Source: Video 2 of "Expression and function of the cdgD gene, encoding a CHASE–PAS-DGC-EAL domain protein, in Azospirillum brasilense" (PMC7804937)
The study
The authors study a gene of the plant-associated soil bacterium Azospirillum brasilense, cdgD, whose protein carries domains predicted to make and to break down the second messenger cyclic-di-GMP. They disrupt the gene and compare the mutant with the wild type, a complemented strain and an empty-vector control for biofilm, surface polymers, motility and wheat root colonization.

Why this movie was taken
It belongs to a set of four, one per strain, showing cells under free-swimming conditions in liquid (broth) medium. This one shows strain 12-A, in which cdgD is interrupted by a kanamycin-resistance cassette. It is a single greyscale view without a fluorescent marker; bacteria appear as small dark or pale bodies on a grey background. The file has 128 frames of 640 by 512 pixels. Frame interval, total duration and scale are not given, and no clock or scale bar is visible in the frames seen. The strain is assigned from the file number and the supplementary legend, as no label is visible.

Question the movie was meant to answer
How do cells lacking a working cdgD gene behave in liquid, in terms of individual movement and association with one another?

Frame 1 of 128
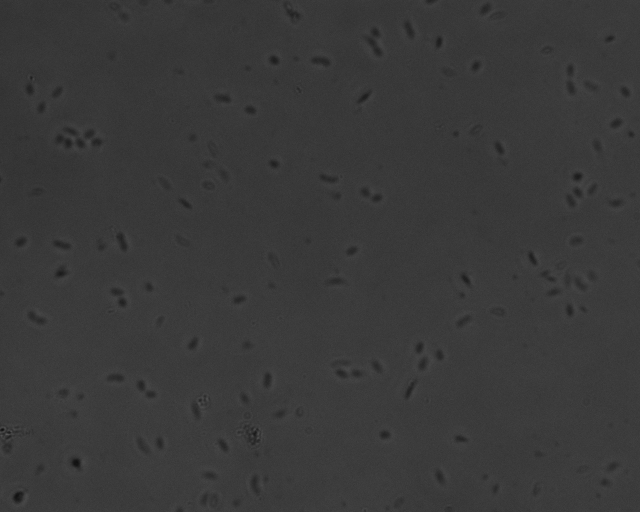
The system is a suspension of *Azospirillum brasilense*, short plump soil bacteria that swim in liquid by rotating a single polar flagellum. In many bacteria, cyclic-di-GMP helps set the choice between swimming and settling: high levels favour polysaccharide production and adhesion, low levels favour motility. CdgD carries a GGDEF domain predicted to make this messenger, an EAL domain predicted to degrade it, and CHASE and PAS domains that probably sense signals. These cells lack working CdgD. If the protein mainly makes cyclic-di-GMP, its loss should favour free swimming and weaken cohesion; if it mainly degrades it, the reverse.

At the start, the population is mostly dispersed: the cells lie singly or in pairs, some sharp and dark, others pale and blurred because they sit at other depths in the liquid. Several pairs are joined end to end, and some longer cells look pinched in the middle, consistent with recent or unfinished division. Association is not absent, since about seven cells form one compact group and a few looser clusters lie elsewhere, but no large floc is visible. Whether grouped cells adhere or merely lie close, and which cells swim, cannot be read from one frame; neither can a mutant effect without the wild type.

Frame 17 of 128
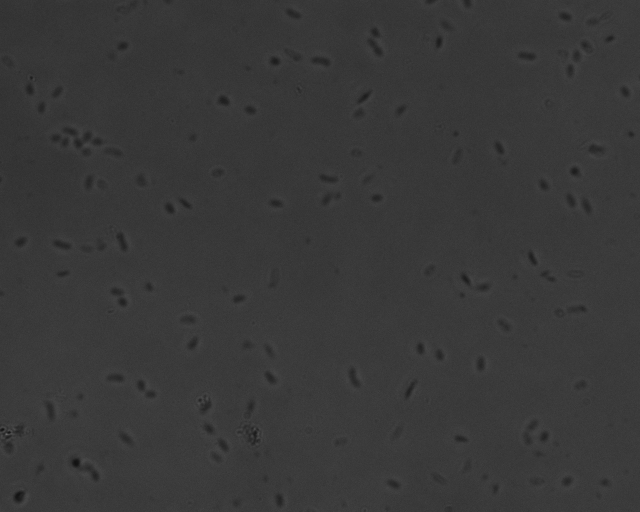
Many cells swim actively, so flagellar motility survives without working CdgD. Free cells shift by up to four or five body lengths from one frame to the next, in all directions but preferentially along their own long axis, and fade as they change depth. Flow would carry them one common way, and Brownian motion would scarcely favour the long axis over such distances, so flagellar propulsion is the likely cause. About half of the sharply visible cells, including the end-to-end pairs, keep their places instead. They are probably stuck to the glass. Without a frame interval, speed cannot be given.

Contacts with swimmers are mostly brief: they lie against a fixed rod, forming a V or bent shape, yet the rod is alone again by the end. The loose group of four in the lower middle and most of the pale cluster on the right have dispersed, so these were probably chance crossings rather than clusters. The compact group persists, with changing cells at its edge, suggesting limited adhesion there. Whether losing CdgD alters this balance needs the wild type.

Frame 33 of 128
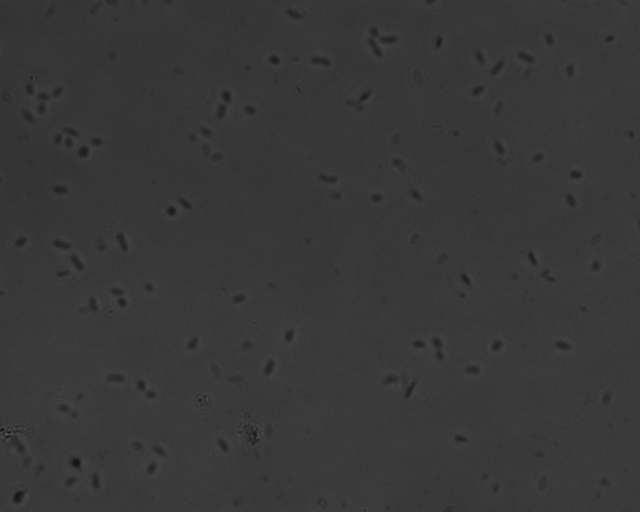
Without working CdgD, the cells still make mostly brief contacts, but some now last. Below centre, a cell joins one of two neighbouring cells early in the interval, apparently end to end, and the resulting trio persists to the end, while swimmers near the slanted rod just below it come and go. Since the partner kept its place beforehand, this looks like capture beside a surface-held cell, not division; polar adhesion is a plausible cause, but lasting proximity does not prove a bond.

Several held cells pivot: the trio's outlying cell repeatedly changes angle, and elsewhere cells switch between rod-like and round, end-on profiles without travelling. They are probably anchored at one pole or by a flagellum, which refines the earlier idea of cells simply stuck to the glass.

The compact group drops from about seven or eight cells to five, mostly late in the interval, so at least its outer members are weakly held. No growing floc appears.

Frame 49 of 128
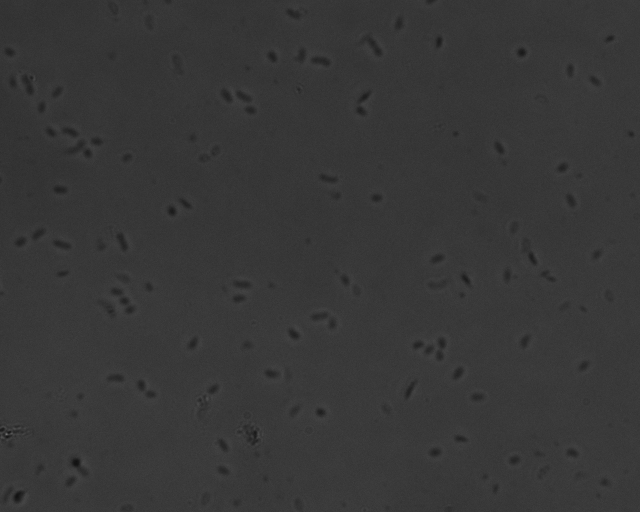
Without working CdgD, the cells keep swimming and trading partners, while a few surface-held contacts outlast the passing traffic. Near the top, two neighbours leave a fixed rod early on, and the slanted rod below centre also loses its companions. By contrast, a cell left of the upper centre comes to lie between two held cells early in the interval and stays there to the end. The trio below centre persists too, while a fourth cell repeatedly appears beside it. Surface trapping or weak adhesion could explain these stays.

The compact group thins to about three cells before mid-interval and then regains others, reaching five or six, around a rod and a few held neighbours. Its earlier drop therefore looks like turnover rather than steady dispersal.

Pole anchoring gains support from one cell of a pair on the left, which alternates between round and elongated profiles in place, probably tilting about an attached end. Visitors also crowd another pair lower on the left at the end, but no large floc has formed.

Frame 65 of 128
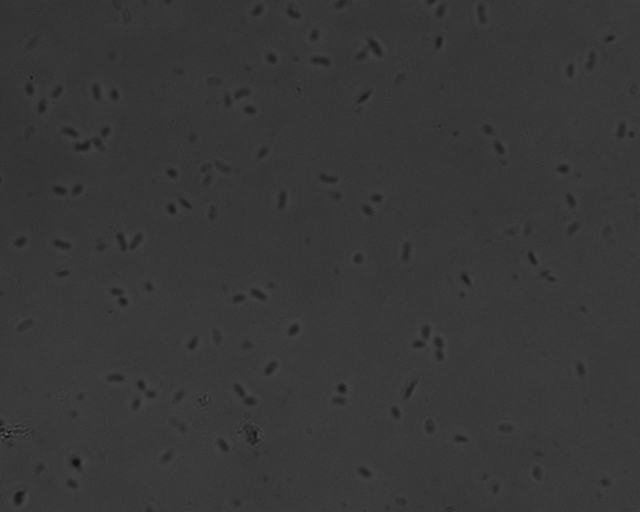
Cells without working CdgD keep swimming, and some change over to surface-held behaviour. Below the centre, a cell arrives early in the interval, shows a round, nearly end-on profile and holds its place to the end, while swimmers come and go beside it. It is probably held upright by one pole or its flagellum. A solitary cell to its left swings through different angles without travelling, as a tethered cell would, whereas another farther left keeps one angle, as if held along its body.

New contacts also form: in the left-centre, a swimmer settles almost end to end with a held cell by mid-interval and stays, and further left a late arrival forms a V with a fixed rod. The trio below centre persists; its fourth member leaves early and another cell takes that spot at the end. Captures also loosen: late in the interval, the cell caught left of the upper centre and one neighbour lose their steady places.

The visitors crowding the lower-left pair are gone almost at once, so that was traffic rather than aggregation. The compact group swells briefly to about eight, then returns to five or six. Capture therefore continues, but clusters still do not grow into flocs.

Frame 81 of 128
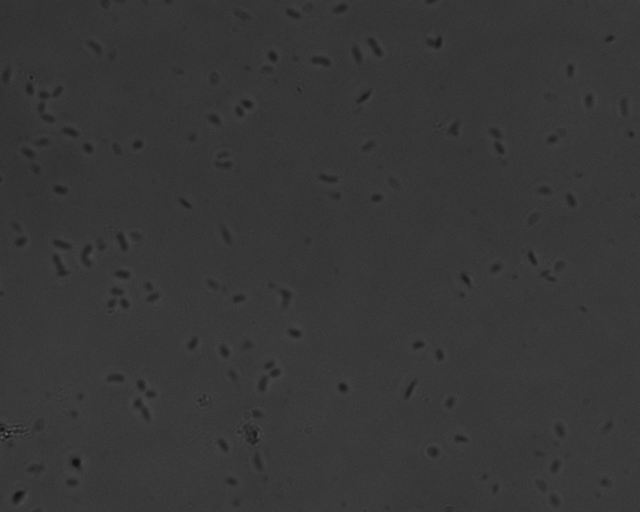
Surface capture is reversible in these cells without working CdgD: several longer-lasting contacts break during this interval. The captured member of the trio below centre leaves early, with the two original neighbours still in place, and the almost end-to-end pair in the left-centre parts late. The tilting cell of the pair on the left also departs late, while its partner holds its angle and place. The compact group on the left keeps several members until late, then opens up until one rod holds its old place and the others lie well apart. Even its longest-staying neighbours were thus probably held by weak adhesion or shared trapping near the glass.

Capture continues elsewhere. Third cells join both the lower-left pair and another pair farther down, and stay. Just above the lower-left pair, an arriving rod settles beside a small held cell and swings through several angles without leaving, as expected if one end is tethered. The upright cell below centre also persists.

Gains and losses thus roughly offset each other, and no floc grows. Whether this exchange is specific to the mutant still needs the wild type.

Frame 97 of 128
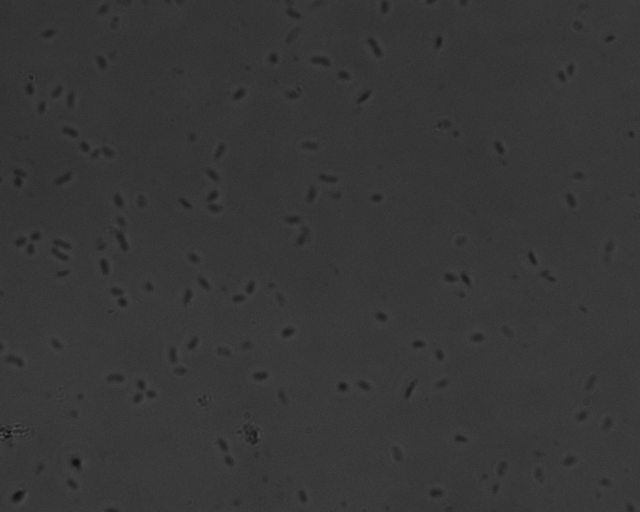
Cells without working CdgD continue to swap partners around the surface-held cells, so new attachments remain mostly reversible. On the right, a swimmer comes to rest beside a fixed rod early in the interval and stays with it to the end, changing its angle. Higher on the same side, passing cells line up end to end with another fixed rod more than once but soon leave it alone, so an end-to-end arrangement need not mean a lasting bond. On the lower left, one trio falls to a pair, whereas the trio below it is a trio again at the end after its third cell strays briefly.

Tethering gains support on the left: the rod captured earlier swings from horizontal to steep angles and back to a slant beside its small neighbour without escaping. Late in the interval, cells line up around a held cell at the upper left, but membership keeps changing, so this is probably crowding rather than a floc.

In other work on *Azospirillum*, reversible attachment thought to depend on the polar flagellum precedes irreversible anchoring that likely involves extracellular polymers (PMC8100600). The tethered and exchanging cells resemble the first step, though whether losing CdgD keeps them there needs the wild type.

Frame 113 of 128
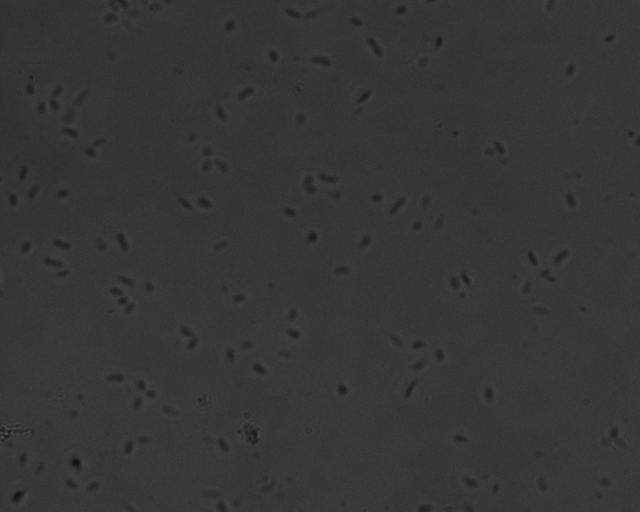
Most new partnerships formed by these cells without working CdgD still come apart. On the upper right, a pair keeps close company until mid-interval, then one member leaves while the other holds its place. Near the left edge, one close pair becomes a single cell by mid-interval, and a trio below it changes membership and is down to one cell by the end. The lined-up cells at the upper left reshuffle and mostly disperse, which supports crowding rather than a floc.

The held anchors outlast this turnover: the lower-left trio stays, while the pair above it gains changing visitors. The rod beside a small held cell on the left keeps swinging through steep and slanted angles, and the rod captured earlier on the right also pivots without leaving. Flagellar rotation against an attachment or Brownian pivoting could both cause this. About half of the sharply visible cells still keep their places, much as at the start, so the held population neither spreads nor dissolves even as its visitors change.

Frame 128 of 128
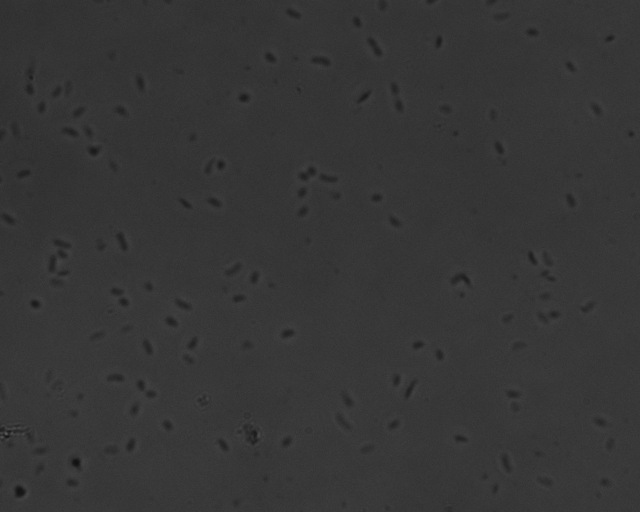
Cells without working CdgD end the movie much as they began, with swimmers exchanging partners among a large population of held cells. The upright cell below centre keeps its place until the last moment; only in the final view is its dark round profile missing, with a paler, elongated cell close by. It may have detached or merely tipped over, and nothing later can decide.

Crowding peaks and fades. The upper-left cells briefly form a ring-like cluster late in the interval and then spread out, and a foursome on the left falls early to two. Near the left edge, the captured rod swings to nearly upright again while other cells gather around it, making a group of about five. On the right, the captured rod and its fixed neighbour now meet in an arch, consistent with pivoting about an attachment.

Swimming and attachment, some of it lasting and some transient, therefore persist without CdgD, and no large floc forms. Whether losing CdgD reduces swimming or cohesion can only be judged against the other strains.

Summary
The system is an *Azospirillum brasilense* suspension in which flagellar swimming brings cells together and weak attachment sometimes holds them, here without working CdgD. Other work describes CdgD as acting on motility and biofilm through its cyclic-di-GMP-making activity (PMC9683572), but the messenger is not measured here. At frame 1 most cells lie singly or in pairs, with one compact group of about seven.

Two populations coexist throughout. Swimmers move up to four or five body lengths between successive frames, preferentially along their long axis and without a common direction, which indicates propulsion rather than flow. About half of the 65–70 sharply visible cells keep their places. Swimmers meet these held cells, mostly briefly, and a few stay: a third cell joins two neighbours below centre by about frame 21 and leaves at about frame 70. The compact group turns over, down to three cells near frame 43 and up to eight near frame 55, then opens up after frame 77.

Between frames 81 and 128 new contacts form and break, and crowds gather and disperse, while the share of held cells hardly changes.

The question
The movie answers the question partly. Cells lacking CdgD swim actively. They associate mostly in small, changing groups, and no large floc is present at frame 128. Attachment is not abolished: about 29 of 67 sharply visible cells at frame 1 have their places occupied almost throughout.

The wild-type movie differs visibly: several star-shaped rosettes of about four to ten cells, joined at their inner ends, persist and sometimes turn or drift as units. The mutant movie shows no lasting rosette, although it has at least as many cells in view. That fits weaker cohesion without CdgD. However, neither of the other two movies shows such rosettes, although the set should include the complemented strain, so the difference cannot be assigned to CdgD from one recording each. Held cells range from almost none in Movie 3 to about three-quarters in Movie 4, so slide and focal depth probably matter greatly. Matched density and focus, a known frame interval and scale, and replicate fields are needed.

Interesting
1. Held cells behave in two ways. The slanted rod below centre keeps one angle throughout, whereas others pivot, including the rod captured on the right (from about frame 83). This could separate whole-body attachment from tethering by a pole or flagellum. I am fairly confident of the difference, less of the cause. Labelling flagella, testing paralysed cells and imaging with TIRF would help.

2. Long attachment can end. A member of the compact group holds its place from frame 1 to about 77 and then leaves, and a tilting cell on the left stays from about frame 11 until about 77. Failure to progress from reversible to firm adhesion is possible, but so is ordinary detachment. Confidence is good for the departures, low for the cause; residence times in all four strains, with polysaccharide staining, would test it.

3. Cells in the wild-type rosettes hold one another, whereas those here mostly hold the glass. CdgD might support cell-to-cell adhesion more than surface attachment. Confidence is low, because the other strains' movies lack rosettes too; counting rosettes in replicate fields of all four strains would test it.

